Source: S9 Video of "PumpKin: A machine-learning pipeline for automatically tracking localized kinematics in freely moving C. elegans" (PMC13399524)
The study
The authors film freely moving adult Caenorhabditis elegans in brightfield, without fluorescent labels, and build software that follows the grinder, a food-processing structure in the pharynx less than 30 µm wide, to measure pharyngeal pumping (feeding movements). Object detectors (Faster R-CNN) locate it, and further steps remove body and plate motion.

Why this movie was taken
It is an additional test with one worm, moved onto a new plate that has a bacterial lawn (OP50 in the main assays) and bare agar. Single panel. The small red mark on the worm is presumably the software's grinder detection. The strain is not stated for this movie. The general methods give a stereomicroscope at 6.3x, 22 frames per second, and plates moved by hand when needed to keep a worm in view, so background shifts may not be worm movement. No clock or scale bar is visible; the playback rate is not stated, and many frames are repeats.

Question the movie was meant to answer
Can the grinder be followed in a freely moving worm near a lawn, and does pumping depend on where the worm is relative to the food?

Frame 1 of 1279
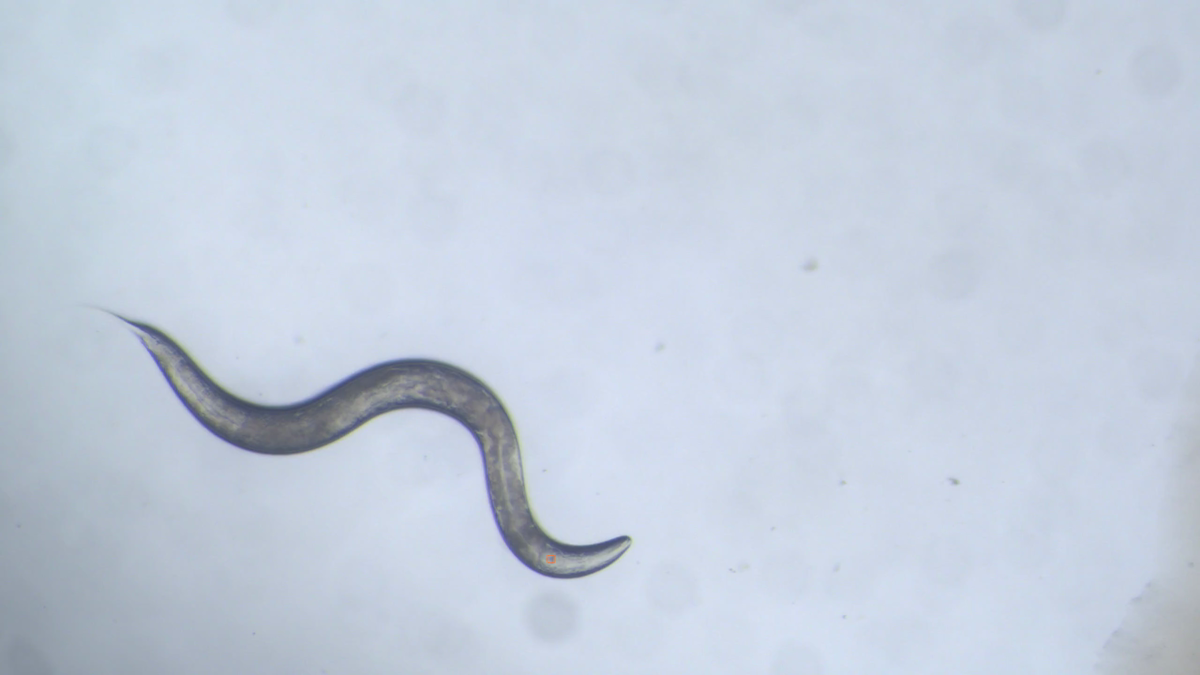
An adult *C. elegans*, probably a hermaphrodite given its slender, whip-like tail, is posed in a sinuous crawling wave on what looks like bare agar, with its head pointed toward the side where a textured, brownish patch, probably the lawn's edge, enters the field. Alternating contraction of dorsal and ventral body-wall muscles makes such bends. Feeding runs on a separate motor system: the pharynx, a muscular tube with its own small nervous system, sucks in bacteria, and the grinder, hard cuticular plates in its terminal bulb, crushes them before they pass into the intestine. The software mark sits just where the paler pharyngeal region meets the darker, granular intestine, as expected for the grinder.

In other work, well-fed worms on bacteria pump about four to five times per second, driven largely by cholinergic MC neurons and promoted by serotonin, and pump more slowly and irregularly off food. The experiment asks whether that switch can be read from grinder motion while the whole head swings, and whether pumping tracks the worm's position relative to food. Here the animal is still roughly half a body length or more from the presumed lawn. One frame cannot show whether it is crawling or pumping; low or intermittent pumping is only the expectation.

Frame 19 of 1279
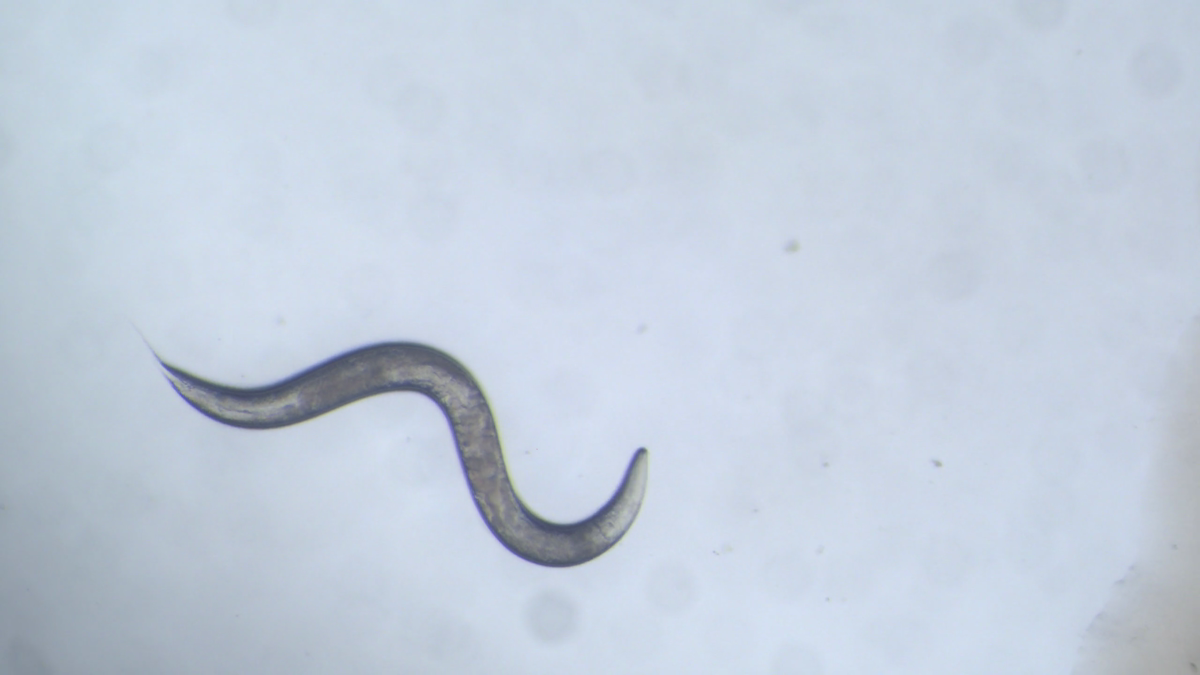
The worm is crawling forward, which the first frame could not show. The pharynx and grinder, at first in the trough of the anterior bend, slide out ahead of it, and the tail is drawn forward along nearly the same curved track. The bend therefore stays almost fixed on the agar while it passes backward along the body, as expected when cholinergic motor neurons contract muscle on one side and GABAergic neurons relax the opposite side. The latest shift of the debris and lawn edge is plate movement, not progress toward food.

The head leads the wave: the nose briefly deflects the other way, extends, then curls strongly into a deeper bend, probably under separate head motor circuits that both steer and sample odours. The head is still on bare agar.

The grinder mark stays at the back of the pharynx until it is missing in the current frame, perhaps because the quick head swing and plate shift blurred it. That is a lost detection, not evidence that pumping stopped; pumping remains unresolved.

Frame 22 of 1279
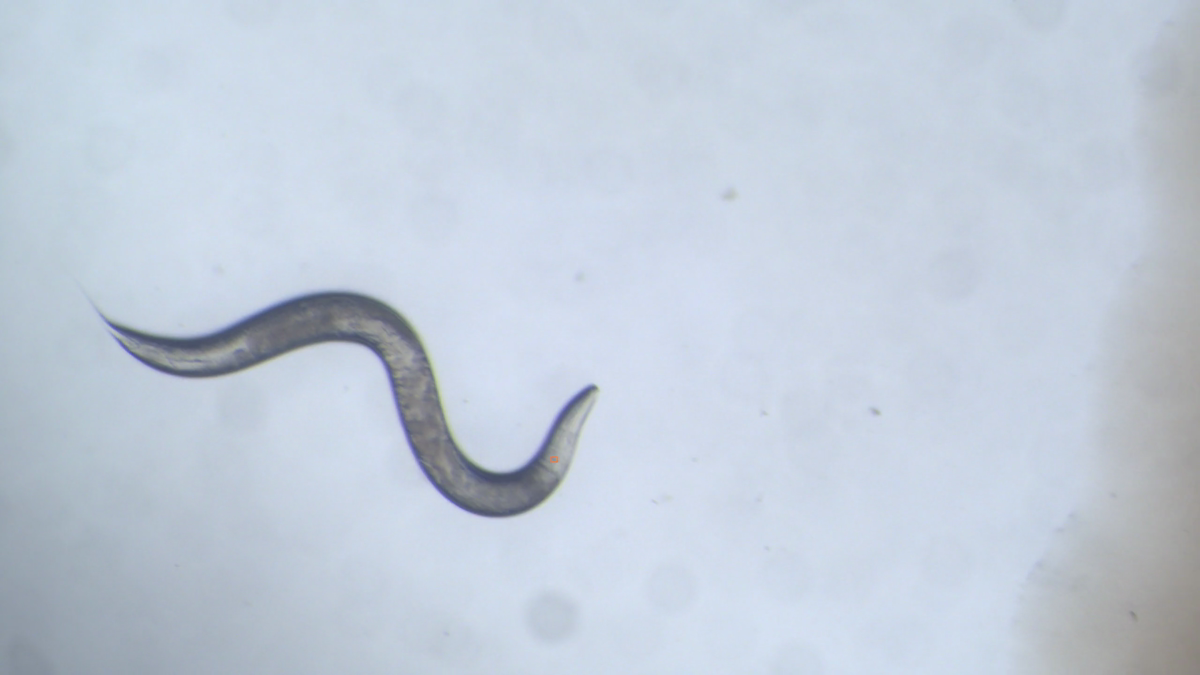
The worm continues forward and its head has begun to reverse its bend. Relative to the debris, nose and tail tip both advance by a few percent of body length, while the crest and trough of the body wave stay nearly fixed on the agar, so the trunk is still sliding through its own curve. The head, which was curled inward, now straightens and its tip leans the other way, toward the lawn side. Head muscles on the previously stretched side are probably now shortening as the opposite side relaxes, starting the next half-wave. This could be ordinary undulation rather than steering toward food odour.

The grinder mark has returned to the back of the pale pharynx, just ahead of the dark intestine, which supports the earlier loss being a detection failure. The lawn appears nearer mainly because the plate moved; the nose remains over half a body length away on bare agar. Single detections do not reveal grinder strokes, so pumping is still unresolved.

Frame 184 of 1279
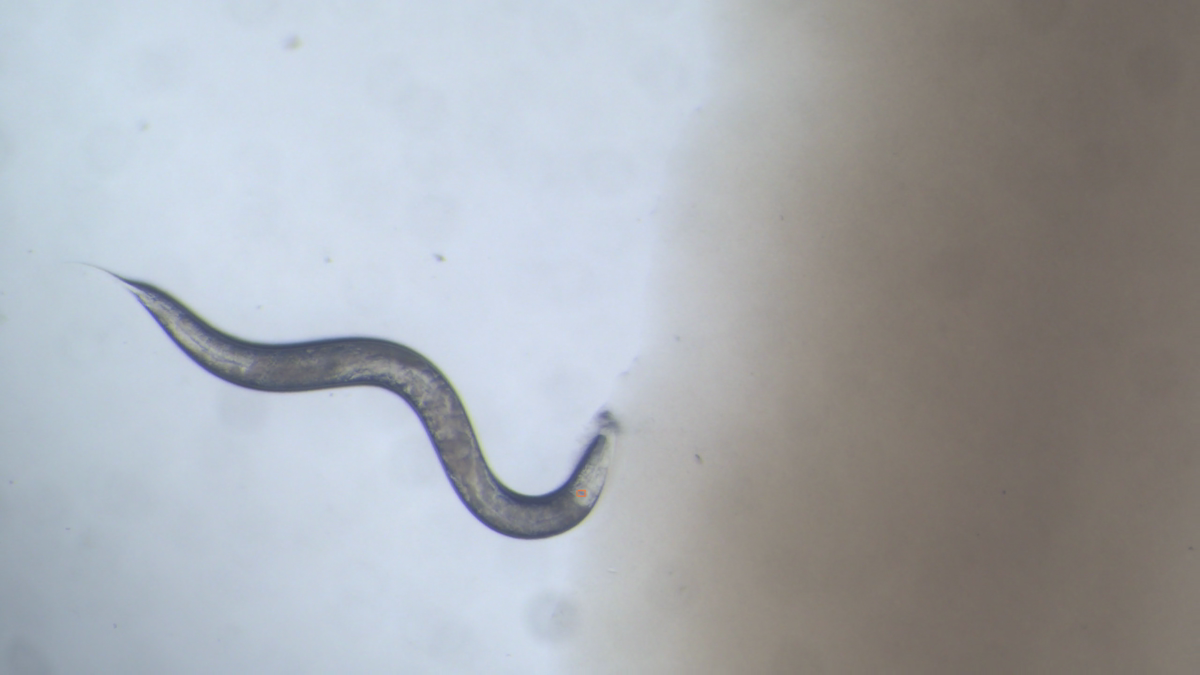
The worm reaches the food and slows sharply. Relative to the debris, it first crawls forward by roughly two-thirds of a body length, passing bend after bend backward along the trunk while the head alternates from side to side. Once the nose meets the lawn margin, the grinder's pace falls to about a third. The trunk creeps on by only about 7% of a body length along an almost fixed curve, while the nose keeps sweeping along the margin.

The drop coincides with contact, so it looks like a response to food rather than to its odour at a distance. In other work, worms meeting a lawn edge halt abruptly, driven mainly by serotonin from the pharyngeal NSM neurons (PMC4743430). Dopamine neurons that feel bacteria also slow the worm, chiefly the dorsal CEP pair in the head (PMC4872038), but in well-fed dopamine-deficient worms the immediate slowing was spared and the deficit was seen at five minutes (PMC13401234). Which amine acts here, and whether this worm was fasted, is unknown. A physical obstacle could also contribute, since a dark clump, possibly displaced bacteria, briefly sits against the nose.

Only the head lies at the food edge. The grinder mark stays at the back of the pharynx, so feeding could begin here, but its strokes are unresolved.

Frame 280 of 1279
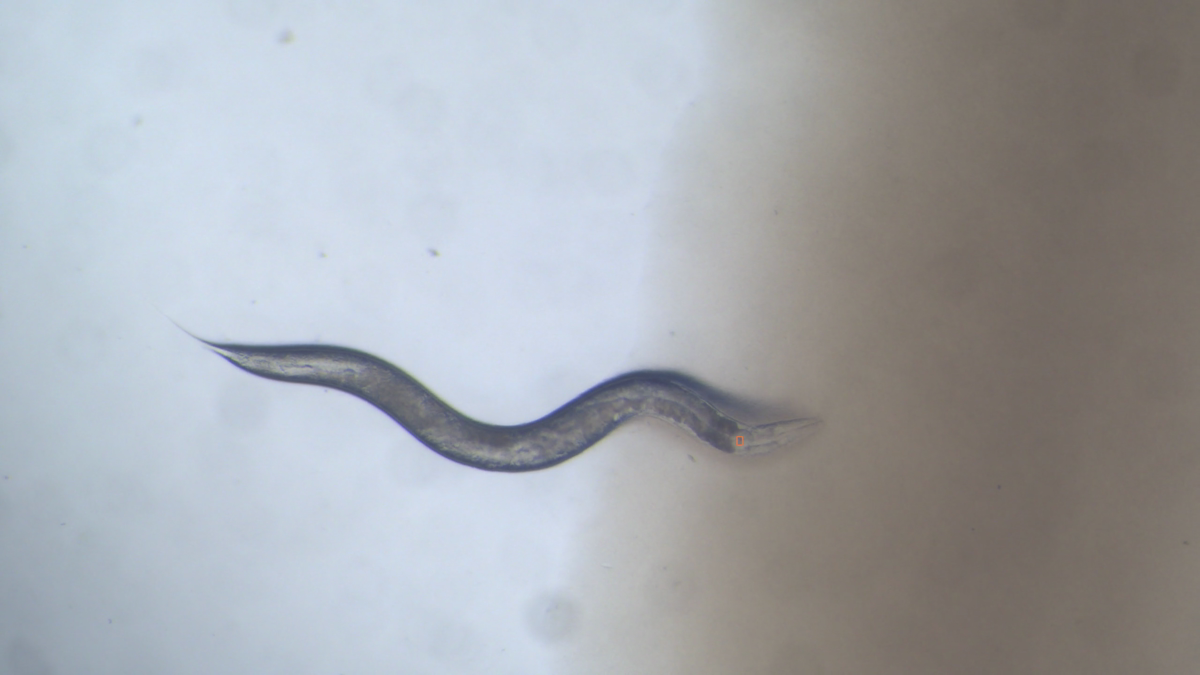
The worm does not settle at the edge but pushes into the lawn, so the near-stop in the last note was only brief, and the dark clump, no longer distinct at the nose, was not a lasting barrier. In other work, wild-type worms likewise pause briefly at a lawn edge before advancing into it (PMC4743430). The head swings toward the food, bends the opposite way and finally lifts back as it extends, so head motor circuits start new half-waves that become an anterior crest. The tail advances only about 15% of a body length, less per frame than on the approach, consistent with continued food-induced slowing, though repeated frames make rates uncertain.

The nose gains more ground because the bends also flatten. The main trough shifts sideways on the agar, so the trunk partly slips out of its track, probably from shallower muscle contraction, altered drag in the bacterial film, or both.

The whole pharynx, with the grinder mark at its rear, now lies among bacteria while the hind body remains on bare agar. Food is available to pump, but strokes remain unresolved.

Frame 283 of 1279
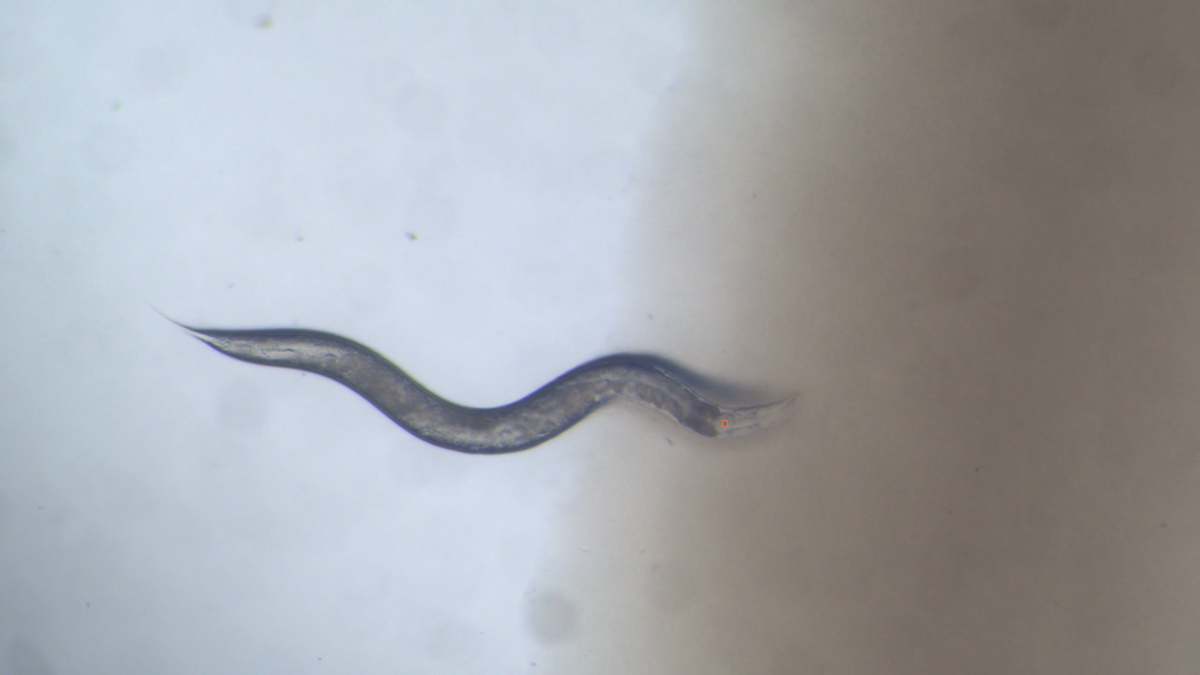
The worm is still feeding a new bend into its body at the head while its trunk creeps only slightly forward. Most of the apparent displacement is plate movement, because the debris and lawn edge shift with the animal. Relative to them, the grinder and tail tip advance by only about 1% of a body length, and the main trough and crest stay almost fixed on the agar.

The nose tip gains little forward ground but bends farther in the direction it had already begun to lift. The head muscles on that side are probably still shortening while the opposite side relaxes, continuing the same half-wave. Over so few frames, this could be ordinary undulation or local sampling of the bacteria, and it gives no new evidence of food-induced slowing.

The pharynx remains in the lawn, with the mark at its rear near the start of the dark intestine. Detection thus survives this small head movement, but grinder strokes, and therefore pumping, remain unresolved.

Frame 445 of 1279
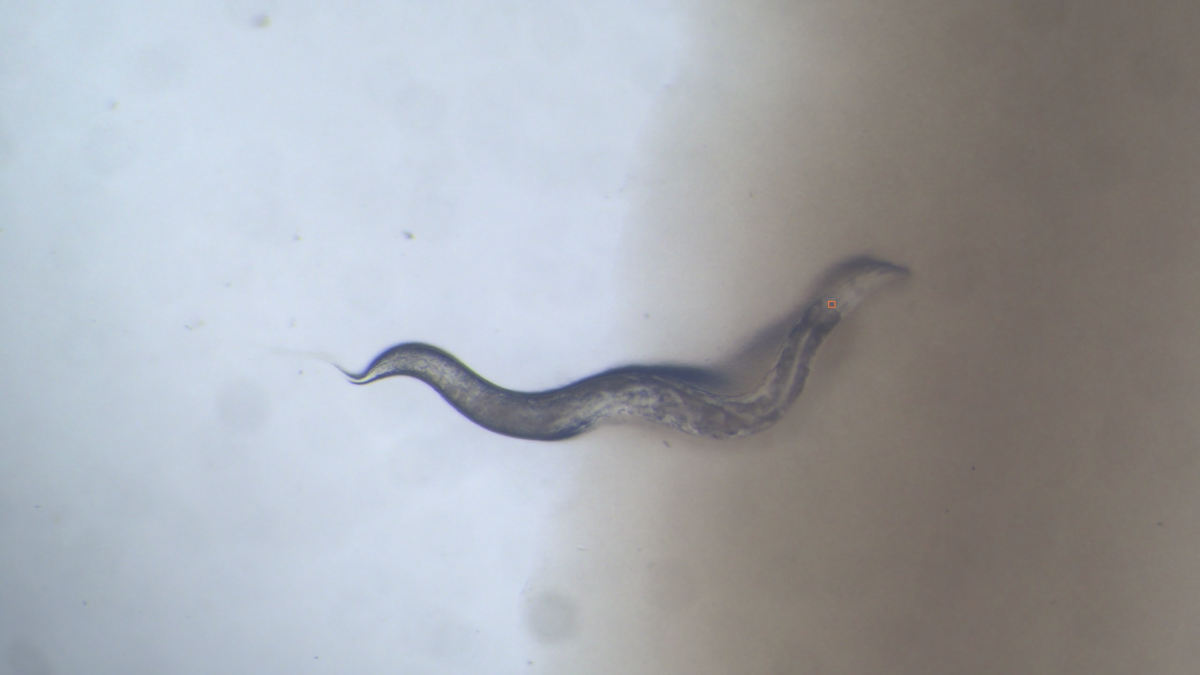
The worm drives roughly half its body into the bacteria, then nearly stops advancing. The head bend that had just begun proves to be the start of a new half-wave: the nose lifts, the pharynx follows, and the bend deepens behind them before the nose finally curls back the other way. With the plate almost still, grinder and tail each advance by about a fifth of a body length, mostly early on.

Late in the interval the grinder hardly moves, while the tail region bends sharply and the main trough shifts forward on the agar instead of staying fixed. Posterior muscle is therefore still active, and the rear is probably bunching behind a slowed front. The onset of a reversal could look similar, but no backward displacement is visible. Food-induced slowing fits, as does altered drag in the bacterial film.

The mark again sits behind the pale pharynx, but late in the interval it drops out repeatedly for a few frames at a time, as the head goes deeper into the lawn; pumping remains unresolved.

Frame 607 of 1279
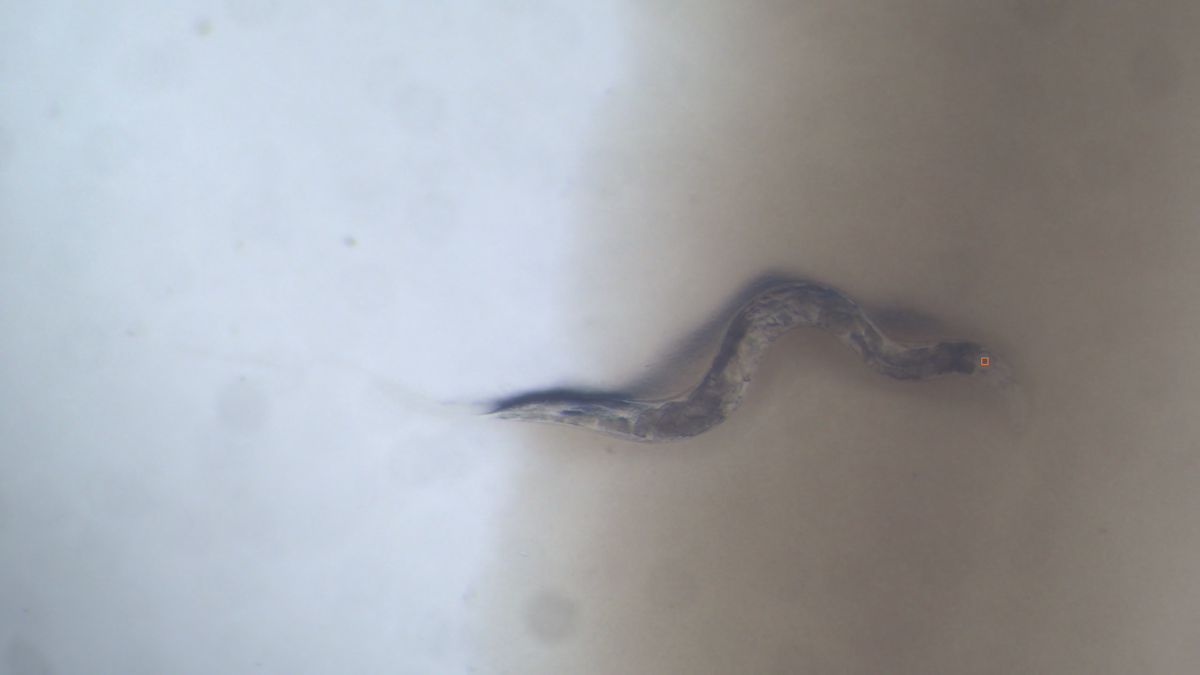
The worm resumes forward crawling and draws almost its whole body into the bacteria, with the tail now at the lawn margin. Against the debris, grinder and tail each advance by about a third of a body length, slowly at first and fastest toward the end. The earlier stall was therefore temporary and did not lead to a reversal. Progress is still only about two-fifths of that on the approach across bare agar, consistent with partial slowing on food, though repeated frames limit the comparison.

The head curls sharply, extends, then bends again, starting new half-waves. Its earlier lifted bend becomes a crest farther back on the body while staying nearly fixed on the agar, so the trunk again slides through its own track. The bunched tail straightens as it is drawn forward, probably as posterior muscles complete their wave.

The pale pharynx has little contrast against the lawn. The mark is lost through much of the sharp head curl, its longest gap so far, when the head is also blurred, and returns at the grinder as the head straightens. That is a detection failure during a bend, so it says nothing about whether pumping stopped; pumping remains unresolved.

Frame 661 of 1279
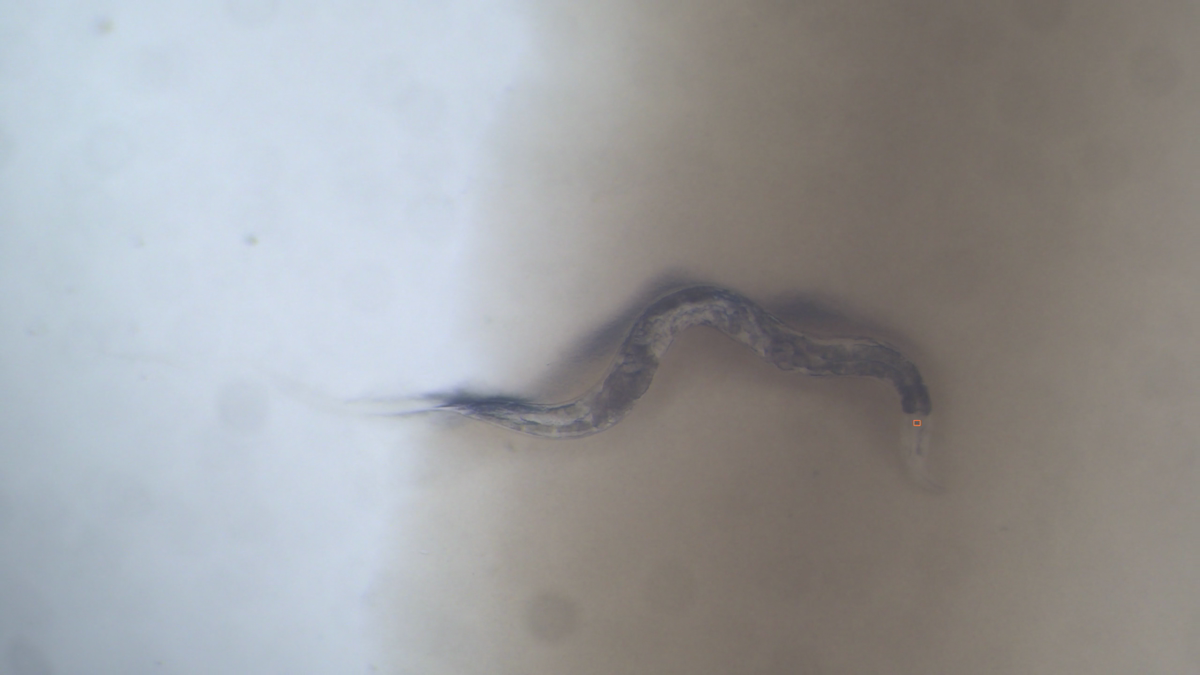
The worm is passing its new head bend back into the trunk. In the last note mainly the pale pharynx was curled; now the front of the intestine has turned too, and the pharynx points almost at right angles to the worm's line of entry. In other work, stretch-sensitive B-type motor neurons let each region bend after the one ahead of it, and that relay is probably acting here. The turn could be a deep ordinary half-wave or a local reorientation within the food.

Relative to the debris, the grinder travels about a tenth of a body length around this curve, much of it near the end. The rear creeps forward a little less, while the main crest and trough stay nearly fixed on the agar, so the trunk still slides through its own track. The average pace resembles that of the preceding interval, showing no further slowing.

The mark drops out during the turn, then returns at the pharynx–intestine junction; pumping remains unresolved.

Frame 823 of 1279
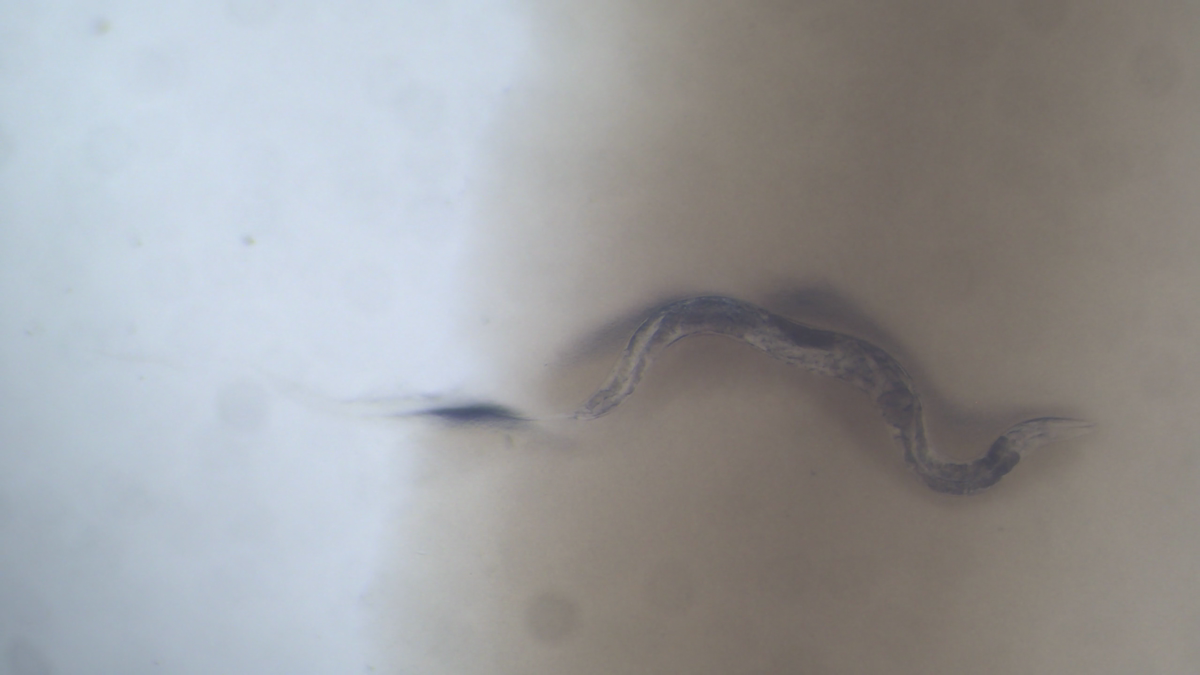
The worm is building its next half-wave and has now brought its whole body into the lawn. The nose swings out of the earlier turn first, the pharynx follows, and the front of the intestine then curves through the same place, forming a new trough. This supports ordinary undulation over a lasting reorientation. The bend order fits a head rhythm relayed backward by stretch-sensitive motor neurons. By the end the nose is levelling out, probably starting the opposite bend.

The grinder travels about a fifth of a body length at a fairly steady pace, so food has not halted the animal. The main crest stays nearly fixed while the tail slides inward from the margin. A dark spindle that had lain along the tail's flank stays behind as the tail pulls free, so it is not part of the worm but probably bacteria pushed aside, or the edge of a groove, where the body crossed the lawn's rim.

The mark follows the pharynx–intestine junction through the swing, with brief gaps, but is absent now. Pumping remains unresolved.

